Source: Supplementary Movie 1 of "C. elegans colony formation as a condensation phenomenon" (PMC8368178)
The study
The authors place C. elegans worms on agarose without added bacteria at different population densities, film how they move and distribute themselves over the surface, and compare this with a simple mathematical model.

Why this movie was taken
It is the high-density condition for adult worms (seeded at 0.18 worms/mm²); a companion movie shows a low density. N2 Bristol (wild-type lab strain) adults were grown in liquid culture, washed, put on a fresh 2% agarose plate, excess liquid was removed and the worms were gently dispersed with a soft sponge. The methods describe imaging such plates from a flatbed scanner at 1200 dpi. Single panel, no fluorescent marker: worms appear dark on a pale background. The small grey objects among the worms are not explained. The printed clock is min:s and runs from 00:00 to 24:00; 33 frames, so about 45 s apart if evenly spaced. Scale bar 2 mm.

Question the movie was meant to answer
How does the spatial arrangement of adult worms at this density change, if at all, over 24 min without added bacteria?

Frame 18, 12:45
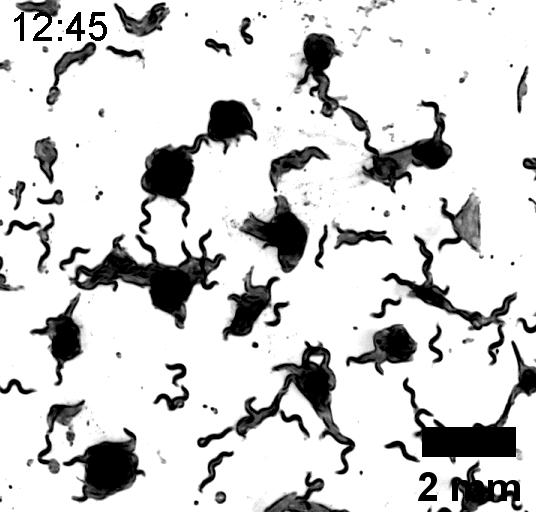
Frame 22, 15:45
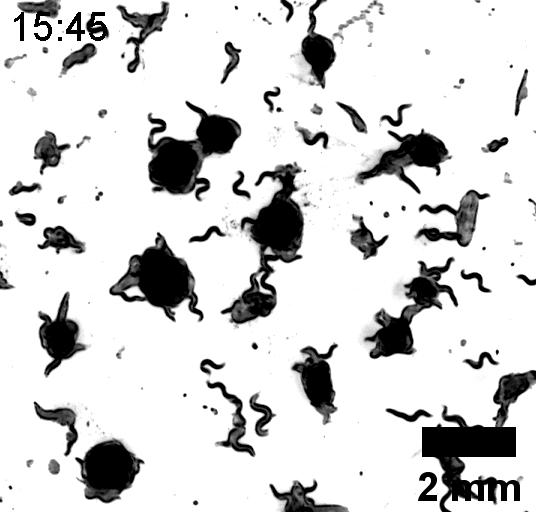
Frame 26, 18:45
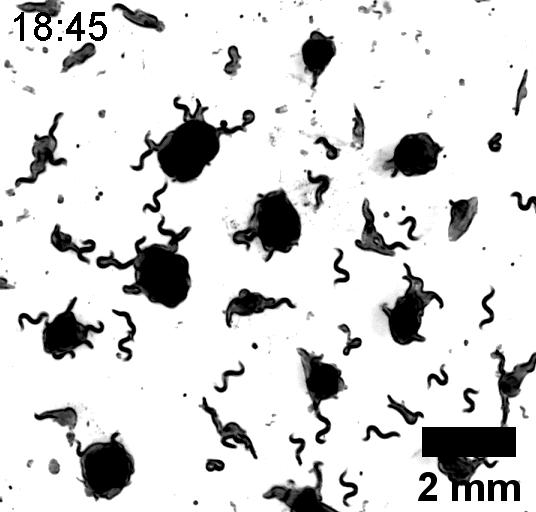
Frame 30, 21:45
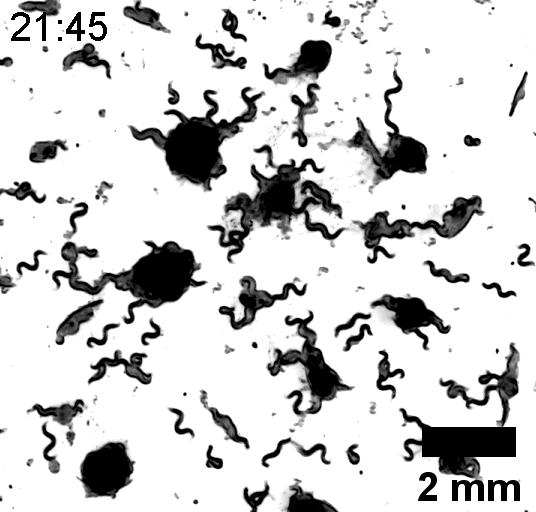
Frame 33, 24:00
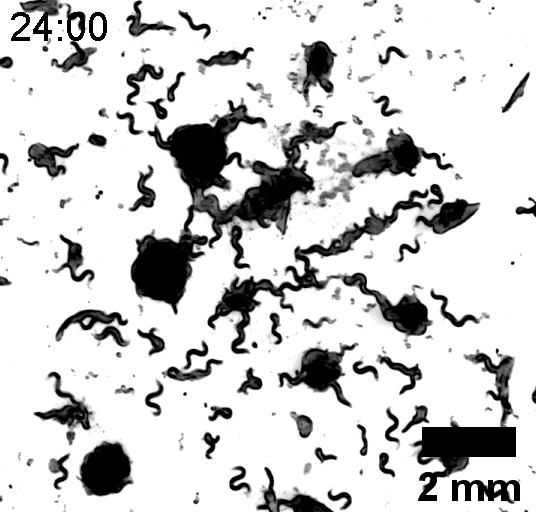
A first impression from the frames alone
A mature, compact core opens abruptly while a similar-sized core stays intact. Seen: the central core sheds chains from 19:30, is still compact at about 21:00, and within one interval (21:45) is a small dark centre fringed by pale, thinly stacked worms and radiating bodies. It only partly regathers by 24:00. The lower-left core, of nearly equal area, barely changes. Inference: exit looks threshold-like and is not set by size alone. The core that failed had many chains and free worms around it, while the survivor was almost isolated, so traffic through attached worms may destabilise a stack. Low internal oxygen, drying or arousal are alternatives that cannot be separated here.

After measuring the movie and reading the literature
Some worm clumps loosen late, others hold
In one film, while worms outside clumps become more numerous again late on, five of nine clumps lose at least a fifth of their dark area, including one large clump that comes partly apart over about three minutes while a similar-sized clump stays intact.

What cannot be settled comes first. This is one film with one equal-sized pair, sampled every 45 s; no individual was tracked, and oxygen, humidity and temperature were not recorded. The paper's other three movies cannot show the event.

The opening itself is real. The central colony is compact until about 20:15; by 21:45 it has a small dark middle, pale fringe and radiating worms. The lower-left colony, 2011 against 2051 px at frame 26, stays within about 11% of its size. Drift and repeated frames are excluded.

It is not confined to one interval. The blackest area goes 2017, 1916, 1513, 847, 683 px across frames 27-31, then recovers to 1473: about three minutes, steepest between 21:00 and 21:45. A threshold is not shown.

Nor is it unique. Comparing late with earlier medians, five of nine colonies lose over 20% of area, three hold and one grows. The far-left colony opened at 20:15 and did not reform. A small one loosened at frame 21.

Meanwhile worms outside colonies increase. With both failing colonies masked, their area is up 23% before the central loss and 52% by frame 30; the rise also appears far from all nine colonies, and in the interior more than at the border. Counts of isolated objects rise less clearly. I read this as ordinary turnover during a late, unexplained redispersal, about 55% likely. Coarsening by size is only weakly supported (rho 0.47, p 0.21, nine colonies).

Traffic as the trigger is not established. Before opening, the central colony had 4.5 contacts and the survivor 6.5, with similar crowding. Contact count precedes area loss (rho -0.41), which favours the idea, but the time-reversed test gives -0.24, the next interval reverses sign, and core radius shows no effect, so much of it looks like fluctuating outlines. Crowding predicts nothing. The first reader is right that size alone does not decide, in one pair of one.

I opened all five source figures and Supplementary Fig 3. Fig 1c prints the 24 min frame without comment, Fig 5b stops before the opening, and its legend says fission might occur in principle. The nearest published result is Sugi et al., where pieces split from C. elegans aggregates under rising humidity. What remains is a single late, partial opening beside a stable colony, worth replicates and longer, faster filming.

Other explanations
1. Traffic through attached chains destabilises a stack (first reader). FOR: contact count precedes area loss within cores (rho -0.41, permutation p below 0.001, 129 intervals); centre coverage reaches 0.35-0.39 at frames 29-30. AGAINST: the time-reversed test also gives -0.24 (p 0.008), contacts track same-frame area (+0.27), a one-interval lag reverses sign (+0.18, p 0.048), and with inscribed radius the forward effect vanishes (-0.10, p 0.26): largely what fluctuating outlines and regression to the mean give, though a residual is not excluded. Near-coverage does not predict loss (rho +0.12, p 0.20). Over 9 cores, prior coverage and contacts do not predict retention (rho 0.42, p 0.26; 0.30, p 0.43). Before opening (frames 26-27), centre 4.5 contacts and coverage 0.12; survivor lower-left 6.5 and 0.105, so the survivor was not clearly more isolated; a modest gap exists at frame 28 (0.18 against 0.12). Likelihood 0.15.
2. Threshold-like failure. FOR: steepest step is one interval; far-left goes in one to two. AGAINST: central loss spans four steps. No rate data at 45 s sampling. 0.1.
3. Drying or water-film change, perhaps scanner warmth. FOR: pale marks at upper right by eye in frames 30-33; Sugi et al.: surface tension binds aggregates, humidity strengthens it. AGAINST: faint-object area there nearly flat, 991-1348 px; agarose lid used. Unmeasured. 0.25 as upstream cause.
4. Low internal oxygen. FOR: Demir et al.: faster at very low oxygen, dissociation when oxygen is blocked. AGAINST: the two larger cores persisted. No oxygen data. 0.15 as upstream cause.
5. Inflow from outside the field. AGAINST as main source: interior, not border, rises. 0.15.
6. Image artefact. AGAINST: stable neighbour, no drift or repeats. 0.02.
Rivals 3-5 can underlie the best description; figures need not sum to one.

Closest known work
NEAREST: PMC6379388, Sugi et al. 2019 (opened by passages). Same: C. elegans aggregates held by water surface tension change shape, and small running aggregates split from edge protuberances as humidity rises. Differs: far denser worms, networks, imposed humidity ramp. 
PMC8368178 (source, opened): same movie; worm exchange, fusion, slow ripening, fission mentioned only as possible. 
PMC7202895, Demir et al. 2020 (opened by passages): oxygen-dependent phase separation on food; swarm dissociates under glass. 
PMC6522220, Ding et al. 2019 (opened by passages): speed switching and edge reversals; states aggregates break up at 7% oxygen. On food. 
PMC10523214 (opened by passages): blackworm tangles untangle rapidly; different species, in water. 
PMC12665682 (opened by passages): review; no such event in the passages read. 
PMC13252393, PMC12757804, PMC4445038: seen in search only. 
LEFT AS NEW: one film of food-free adults in which one large colony partly opens and partly regathers while one matched colony persists, with a late rise in outside-colony area. Not a new kind of event.

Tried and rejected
Drift and repeated-frame checks: nothing. Fixed-window darkness: too noisy, radiating worms stay in the window. High thresholds mask the opening. Automatic abrupt-loss scan gave seven hits: three are core moves or a bridge (12-13, 13-14, 31-32), three are the openings described, and top at 32-33 is visible as loosening in a check. Drying-front test by quadrant: no clear increase. My earlier statement that the two largest cores both grow rested on end frames; medians give 1.19 and 1.01, so it is narrowed. My earlier use of a 63% rise before the main loss included worms shed by failing cores and is replaced by masked values. Contact count: strong forward correlation, but also present in the time-reversed test and absent for radius. A check used a mistyped identifier.

